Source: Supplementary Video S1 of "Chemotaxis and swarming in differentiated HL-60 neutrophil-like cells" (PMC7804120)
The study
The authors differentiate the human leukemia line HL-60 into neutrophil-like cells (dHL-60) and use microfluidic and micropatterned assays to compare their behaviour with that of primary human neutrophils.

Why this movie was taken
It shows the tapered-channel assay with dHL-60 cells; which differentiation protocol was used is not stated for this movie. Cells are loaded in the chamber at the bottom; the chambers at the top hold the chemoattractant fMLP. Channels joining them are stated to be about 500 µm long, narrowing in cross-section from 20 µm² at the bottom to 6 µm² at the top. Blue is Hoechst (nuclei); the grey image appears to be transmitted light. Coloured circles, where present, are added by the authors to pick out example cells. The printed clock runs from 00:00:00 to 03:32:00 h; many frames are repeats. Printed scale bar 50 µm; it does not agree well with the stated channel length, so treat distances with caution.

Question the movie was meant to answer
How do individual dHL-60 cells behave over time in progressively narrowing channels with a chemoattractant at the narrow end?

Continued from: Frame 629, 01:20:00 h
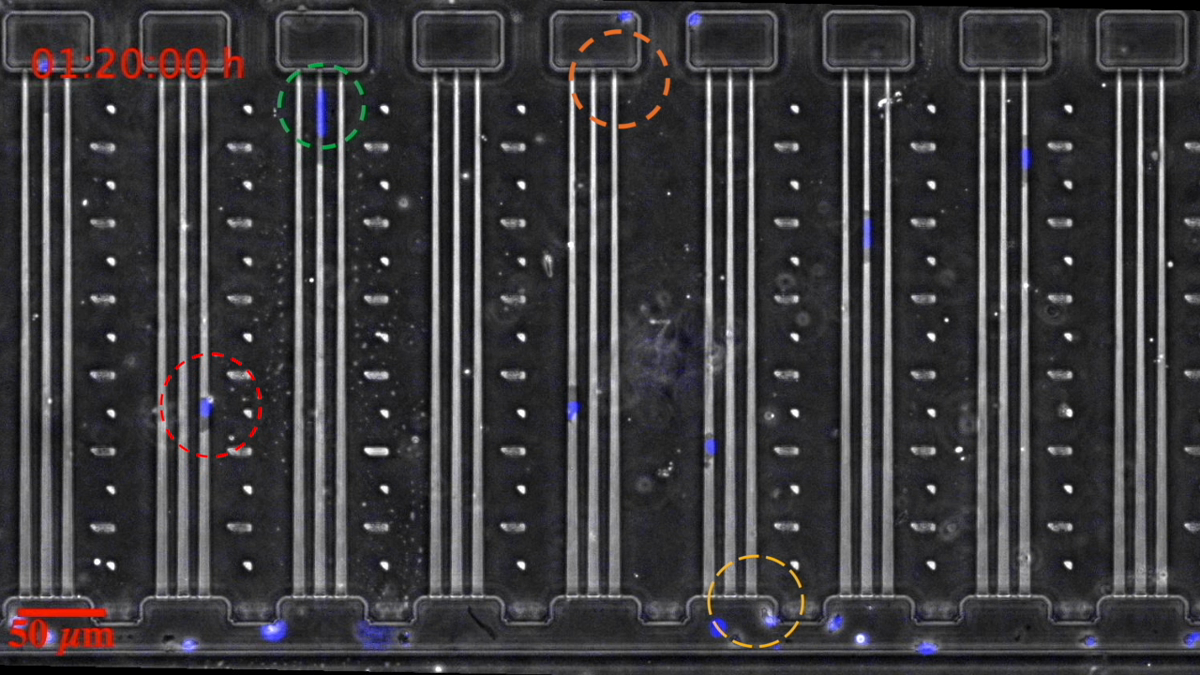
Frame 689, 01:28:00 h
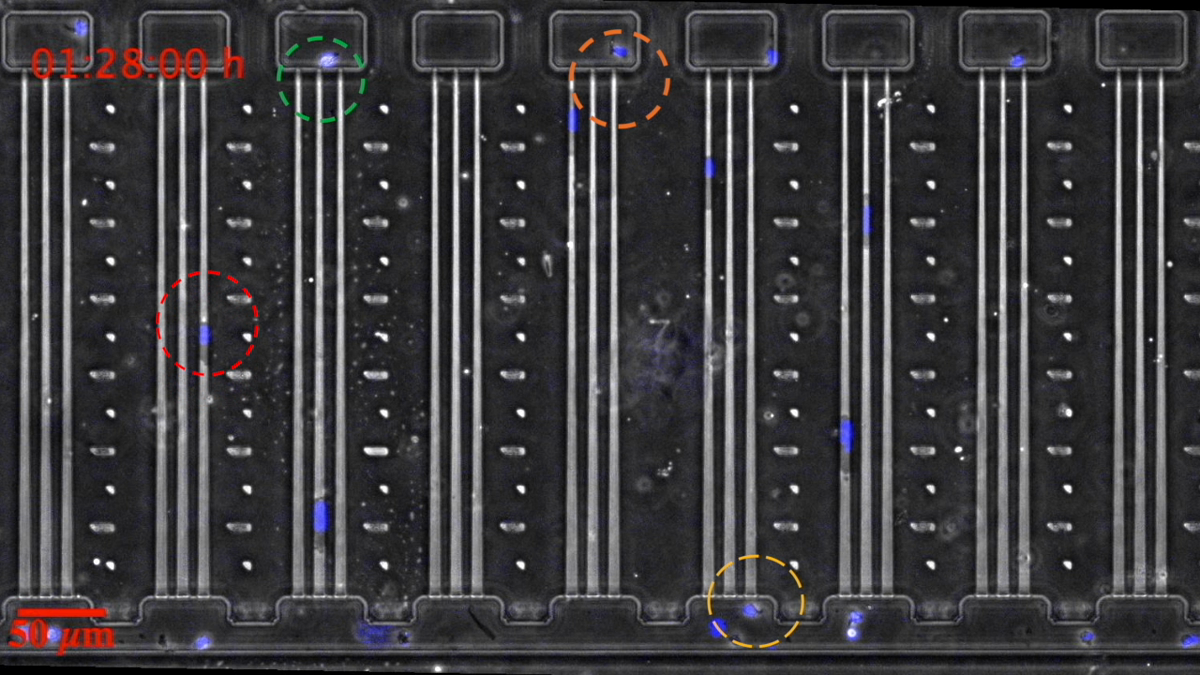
Climbing toward fMLP still dominates, and the third-group cell now completes the slow route: its nucleus, drawn out along the narrow end, straddles the exit by 84 min and is compact inside the chamber by 88 min. That shape recovery supports confinement, rather than a fixed nuclear shape, as the cause of the elongation. The fast entrant also exits by 84 min.

Two climbers in neighbouring groups cover about 30% and then 24% of their channels per 4 minutes despite the tightening, while the late entrant again makes only 1%. Another cell slows from about 8% to 5% near mid-channel with a compact nucleus, so weak propulsion or polarity, not just nuclear squeezing, can probably limit speed.

Recruitment continues: cells at two loading-chamber mouths at 84 min probably supply the entrants about 15% and 31% up by 88 min. No cell reverses within a channel, but several chamber residents reposition, two of them ending nearer the exits, so re-entry remains possible.

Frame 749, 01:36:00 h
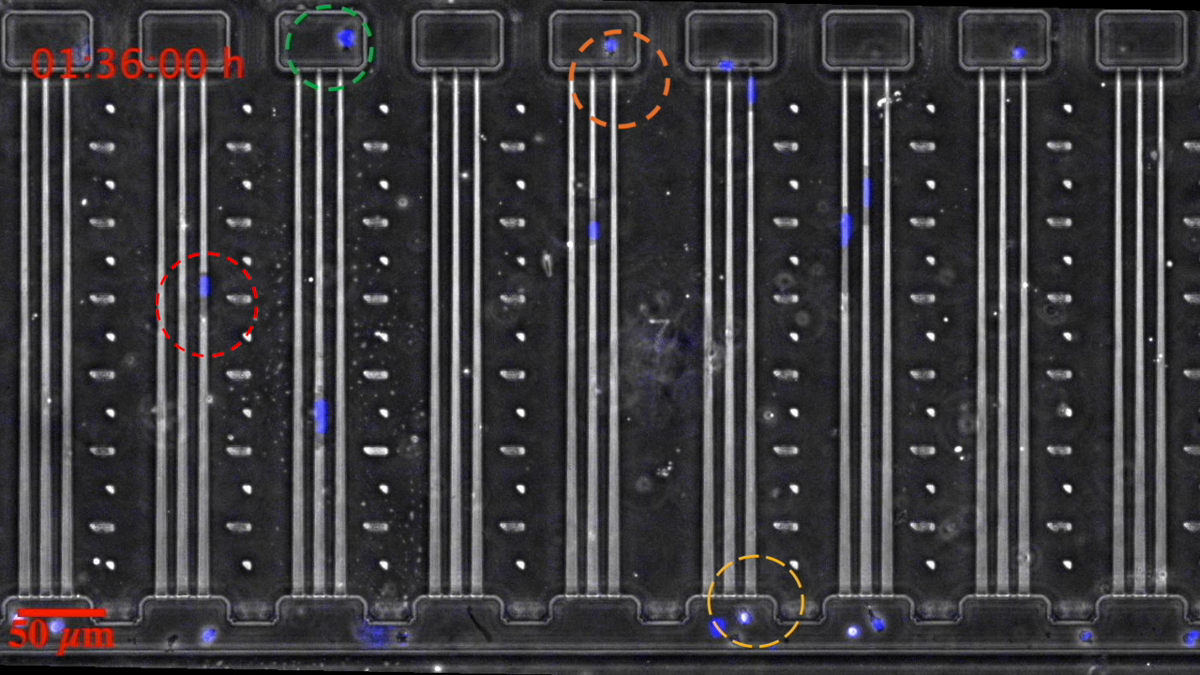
DHL-60 cells again turn back at the fMLP end while others climb, so re-entry is a recurring response. In one chamber, a climber clears its exit by 92 min as a nucleus sits at the neighbouring middle channel; that nucleus is about 30% down by 96 min. It is probably the newcomer, turning within minutes, but the resident could have swapped places. In the next chamber a resident enters the narrow end by 92 min and then descends only about 4%, perhaps held by nuclear squeezing or weak reversed polarity. That group's other climber slows to about 15% before exiting.

The late entrant makes 2–3% per 4 minutes, while the cell in the adjacent channel covers 16% and then 23% into a similar section, with a larger nucleus carrying about twice the Hoechst signal. Local width and nuclear size therefore cannot explain the gap; nuclear stiffness or contractility remain likely. The compact-nucleus climber continues at about 5%, another at about 10%, and no new cell enters from the loading chamber.

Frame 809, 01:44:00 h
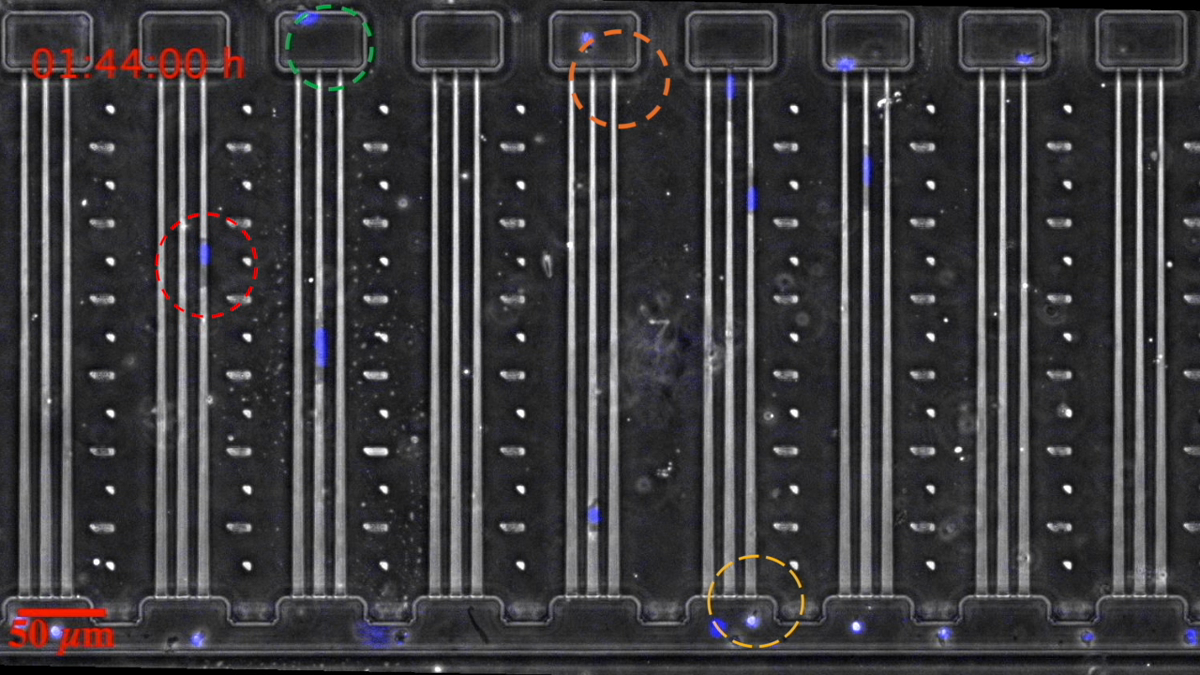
Re-entry spreads as the remaining climbers slow. A second dHL-60 cell leaves the same fMLP chamber, probably the newcomer that had just exited: its nucleus waits at a channel opening, enters by 100 min and is about 4% down by 104 min, leaving no nucleus visible inside. Its chambermate, which had barely descended, makes about 14% and then 6% per 4 minutes. Easier nuclear passage may explain the release but not slowing in a widening path, so unstable reversed polarity is likelier. By contrast, the neighbouring chamber's descender holds a steady 27%.

The fast climber overtakes the late entrant in the adjacent channel, covering about 22% with its nucleus elongated near the exit, then reaching the chamber by 104 min. The late entrant still makes 2%, so its limit is again probably cell-intrinsic. The compact-nucleus climber falls to about 3%, and the third group's climber slows from about 9% to 5% below the tightest section, pointing to flagging propulsion. No new cell enters from the loading chamber.

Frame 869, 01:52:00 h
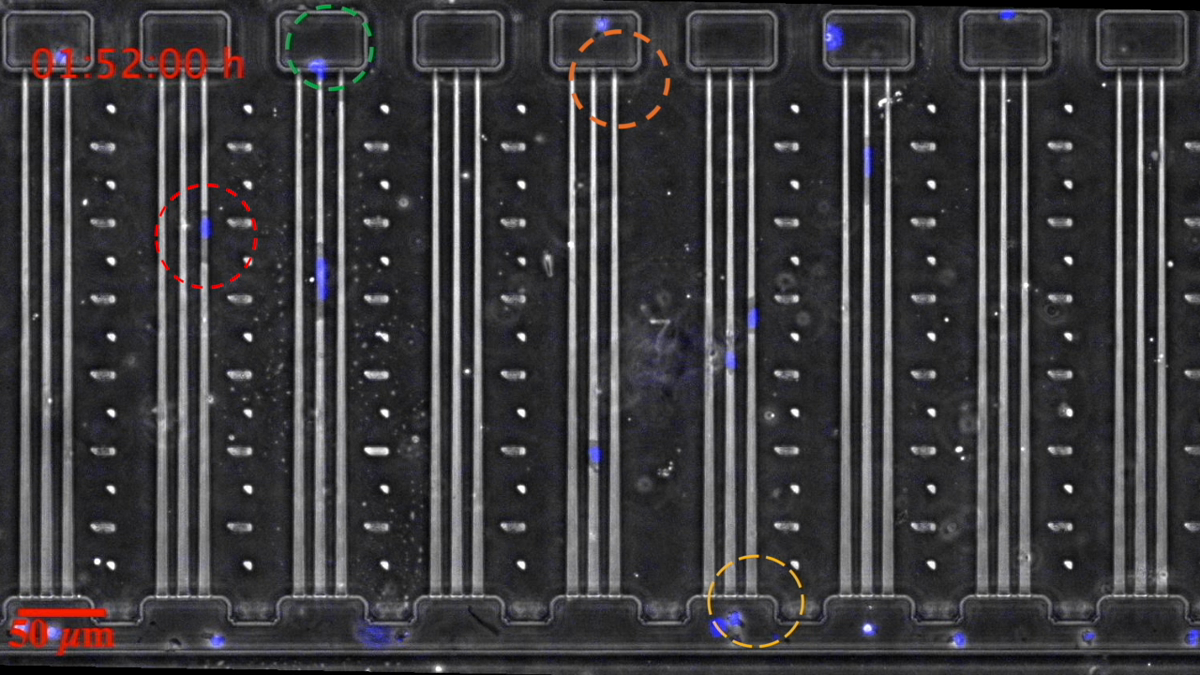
At least one round trip by a dHL-60 cell is reversible at the wide end too. The steady descender reaches its channel mouth by 108 min, then a nucleus climbs about 27% back by 112 min. No other nucleus was visible beneath that channel group, so it is probably the same cell, its front re-formed toward fMLP. That suggests lasting desensitization did not cause its retreat.

In the neighbouring group, the recent re-entrant releases from the narrow end, covers about 27% and 25% downward and passes its former chambermate. The chambermate recovers to about 9% and then 14%, so its slowing was a dip in propulsion; I overread it as failing reversed polarity.

The compact-nucleus climber makes about 1%, then 4%, and the third-group climber holds 6–7% despite the taper, so its propulsion is not steadily flagging. The late entrant nearly stalls at 1–2% in total, its nucleus still elongated. Chamber residents keep roaming, one nucleus now beside the exit of the third-group climber's channel.

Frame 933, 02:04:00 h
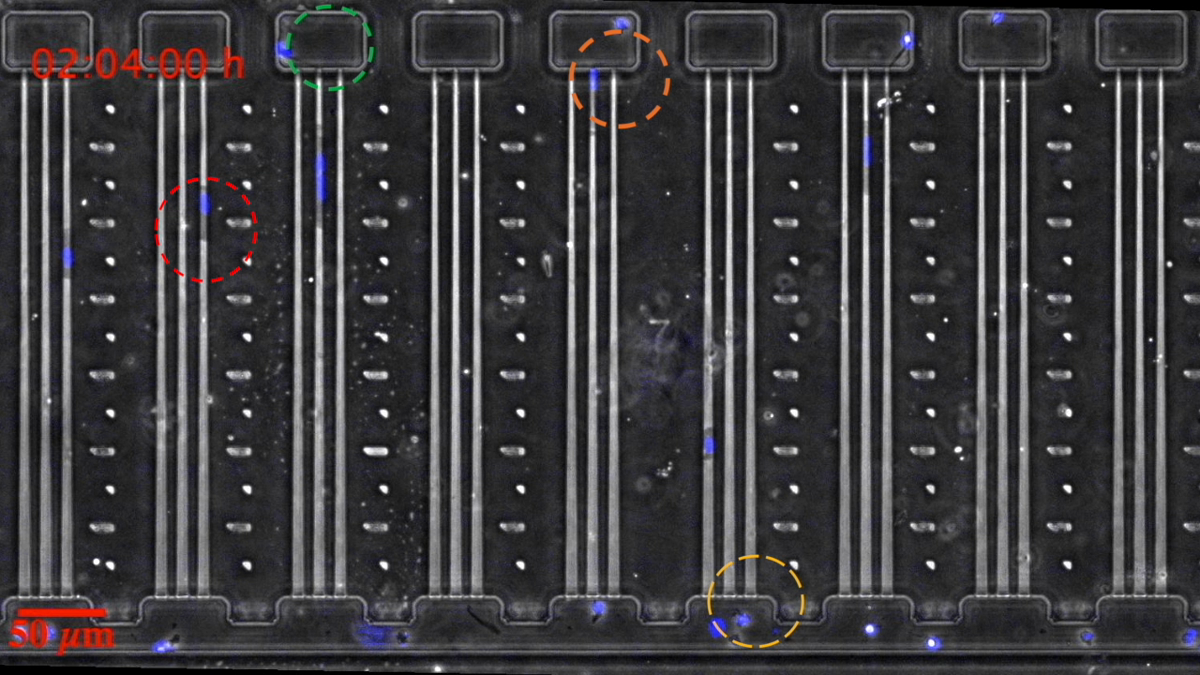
A dHL-60 cell that had retreated nearly climbs its whole channel again, strengthening the view that the retreat left fMLP responsiveness largely intact. Its nucleus advances about 31%, 21% and 19% of the length per 4 minutes, reaching the narrow exit by 124 min. Nuclear resistance probably contributes to that slowing.

In the next group, both descenders hold roughly 25% steps and return to the loading chamber, one by 120 min and the other by 124 min. Meanwhile a nucleus is just inside that group's third channel at 120 min and climbs about 26%. It is more likely the first returner, re-polarized toward fMLP, because the only other motile nucleus that had been nearby appears to have moved beneath the neighbouring group by then; identity is still not certain.

Retreat also begins at the first fMLP chamber. A resident's nucleus enters the narrow end by 116 min with cytoplasm ahead of it, then descends about 12% and 23%, fitting easier passage as the channel widens.

The slow climbers differ: the third-group cell keeps 5–9% per 4 minutes with an elongated nucleus, the compact-nucleus cell makes 1–3%, and the late entrant about 2% in all.

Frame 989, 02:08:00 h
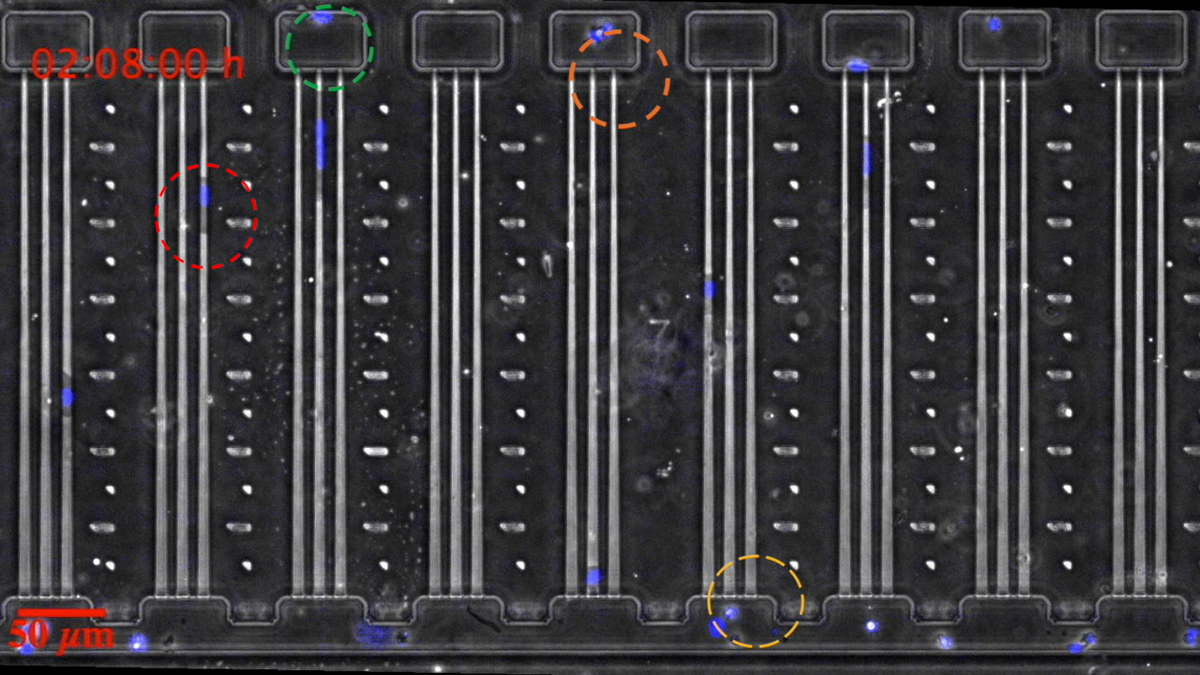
The re-climbing dHL-60 cell re-enters the fMLP chamber by 128 min, where two nuclei now lie side by side. If its identity is right, retreat did not cost it the ability to finish the climb. Below, a loading-chamber neighbour puts its nucleus about 4% into the channel just vacated. In the next group, the entrant speeds up slightly, to about 30%, through a narrowing section, while the first-group descender holds about 27% in the opposite direction. Both polarities can therefore sustain fast migration, which again argues against flow.

The late entrant shows its first sign of losing ground: its elongated nucleus and its body's rear both shift about 2–3% back toward the wide end. This may be slipping or an early reversal; it is too small to decide. A chamber resident now lies flattened at that channel's exit, its cytoplasm just reaching the mouth. Pressure or a weakened fMLP supply could therefore contribute, but the two cells are still about 10% of the channel apart.

The third-group climber keeps about 6%, whereas the compact-nucleus cell makes only 1–2%.

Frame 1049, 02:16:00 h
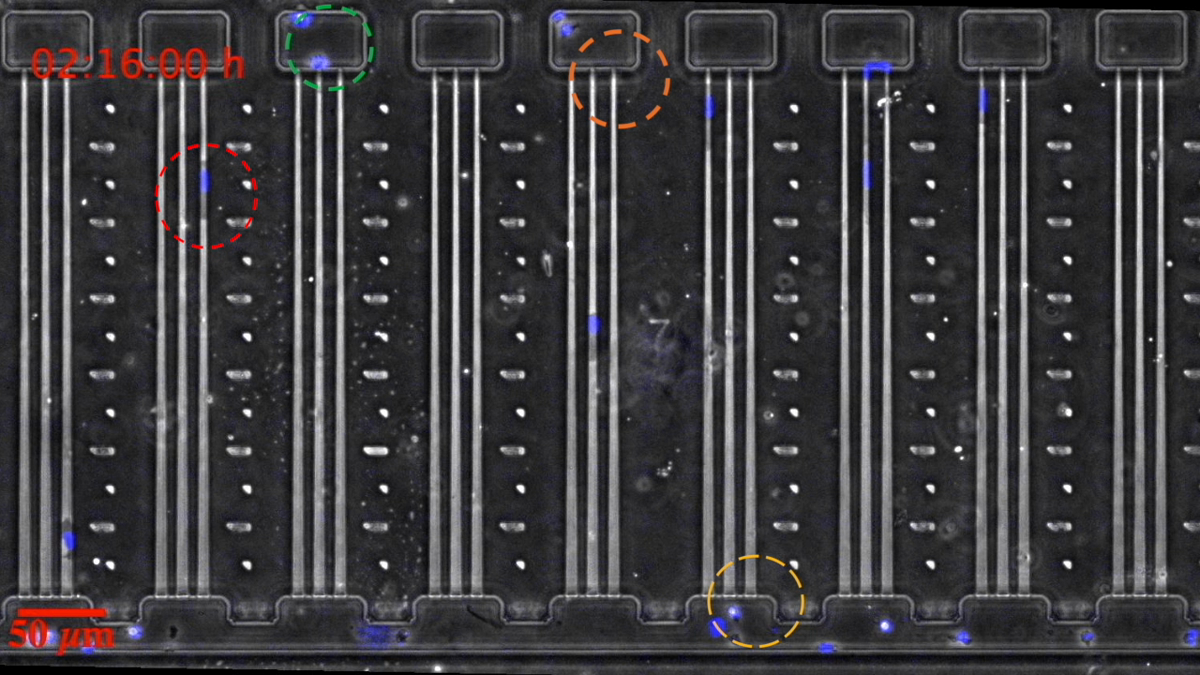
The slow dHL-60 climber in the third group finally gets its nucleus through the tightest section: it straddles the exit at 132 min, then is compact in the chamber by 136 min. This again suggests that a nucleus can deform reversibly, and that slow propulsion can still finish the climb.

Two cells now meet head-on in the late entrant's channel. The flattened chamber resident pushes cytoplasm about a tenth of the way down it by 132 min while its nucleus bends into the adjacent channel's mouth; by 136 min the nucleus bends toward both mouths and no clear gap separates the two bodies. The late entrant loses another 3%, most of it before they meet. Neutrophils can displace fluid ahead of them in narrow channels (PMC7220926), so rising pressure, then obstruction, probably explains the lost ground better than an intrinsic reversal.

Faster climbers brake with tightening. The sixth-group cell falls from about 30% to 22% and then 13% per 4 minutes, the fifth-group entrant from about 31% to 16%. The latter slows near mid-channel, so nuclear resistance may not be the only brake. The compact-nucleus cell makes only 2–3% in 8 minutes. In the eighth group another resident crosses its chamber and is about 6% down by 136 min. The first-group descender dips to 9%, then recovers to 19%, so even an established retreat fluctuates in a widening path.

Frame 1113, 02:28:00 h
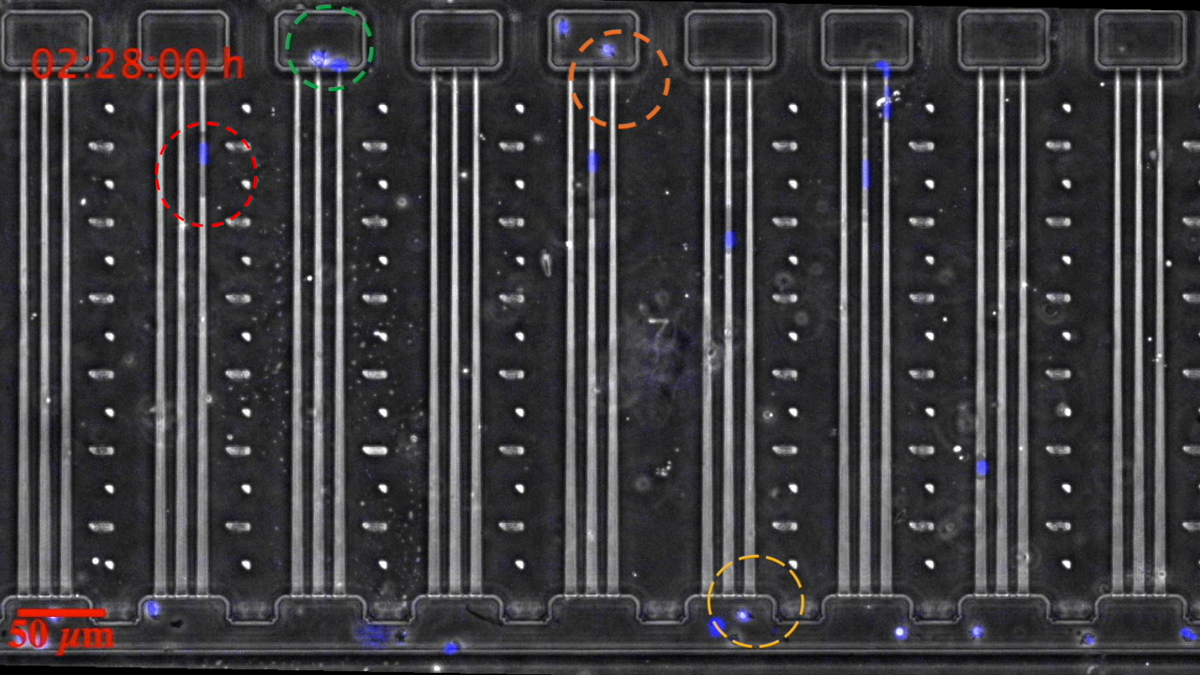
The clearest single-cell reversal so far shows that a dHL-60 cell can turn around minutes after reaching fMLP. The sixth-group climber exits by 140 min, the only nucleus in its chamber, and enters the neighbouring middle channel by 144 min. It then descends about 27% in 4 minutes, so its reversed front and rear consolidate fast.

In the seventh chamber, the resident keeps cytoplasm down the middle channel against the late entrant through 144 min, its nucleus dipping only into the mouth. By 148 min its stretched nucleus threads into the adjacent empty channel instead. The late entrant makes no net movement throughout, so it looks blocked rather than reversing. In other work, a neutrophil obstructing one branch biases others toward the open branch, through hydraulic resistance or an altered gradient (PMC7220926); one choice cannot establish that here.

The eighth-group descender speeds up from about 20% to 27% per 4 minutes as its path widens, whereas the fifth-group climber slows from 12% to 9%, consistent with nuclear resistance. The compact-nucleus cell makes about 5% in 12 minutes, and the first-group descender is back in the loading chamber by 140 min.

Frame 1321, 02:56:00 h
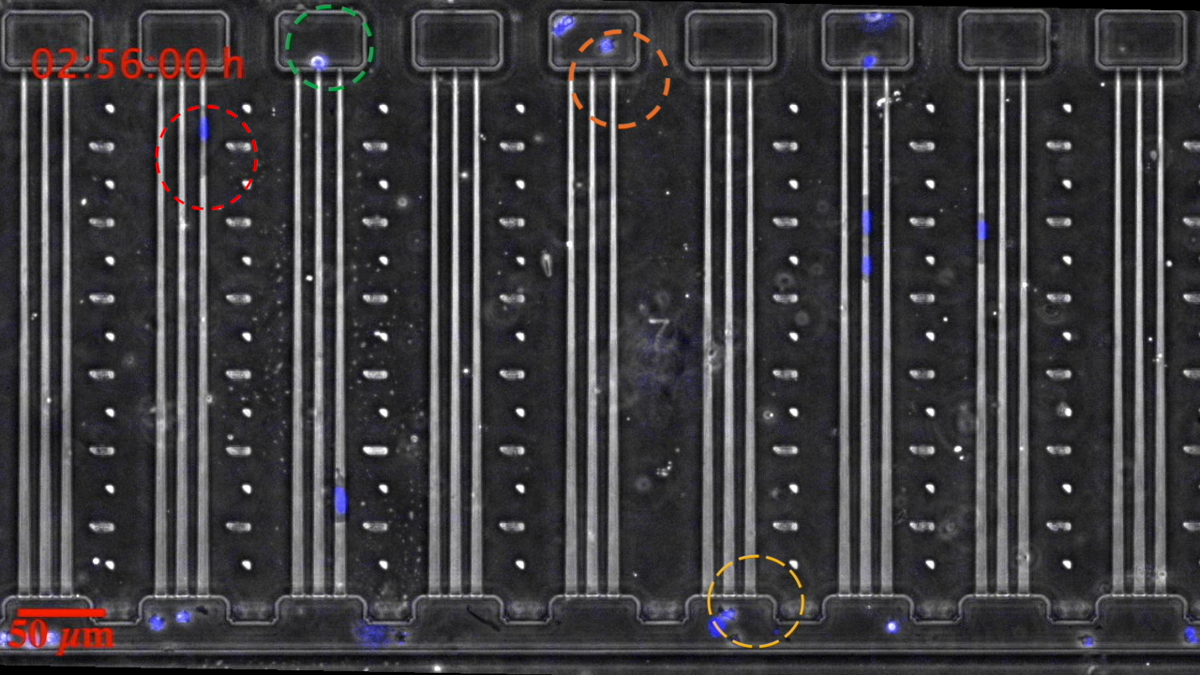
The late entrant resumes climbing as soon as the chamber resident withdraws from its channel. Its nucleus jumps about 6% by 152 min, then rises 2–4% per 4 minutes, reaches the exit at 172 min and is just inside the chamber by 176 min. This supports obstruction as the cause of its standstill and shows that its polarity toward fMLP outlasted it.

The resident itself seems to be pulled two ways. One nuclear body sits about 10–16% down the adjacent channel from 152 to 160 min while another crosses the chamber, trailing a thin dark process toward that exit; by 164 min only one nucleus remains there. A single cell, with about twice the usual Hoechst signal, had entered this chamber, and each body carries roughly an ordinary amount. A lobed or double nucleus drawn apart by competing fronts is therefore likelier than two cells, though the link inside the channel is not visible.

Two dHL-60 cells then climb in tandem behind the late entrant, nearly 20% per 4 minutes. They had been at that group's outer mouths, if they are the same cells, so avoidance of an occupied, more resistive channel looks less likely.

The eighth-group descender reaches its mouth; it or a neighbour climbs about 28% in 4 minutes, then nearly halts in the taper. The sixth-group reverser returns to loading, the fifth-group climber exits, and a third-chamber resident descends steadily to about 82%. The compact-nucleus cell gains only about 5% overall.

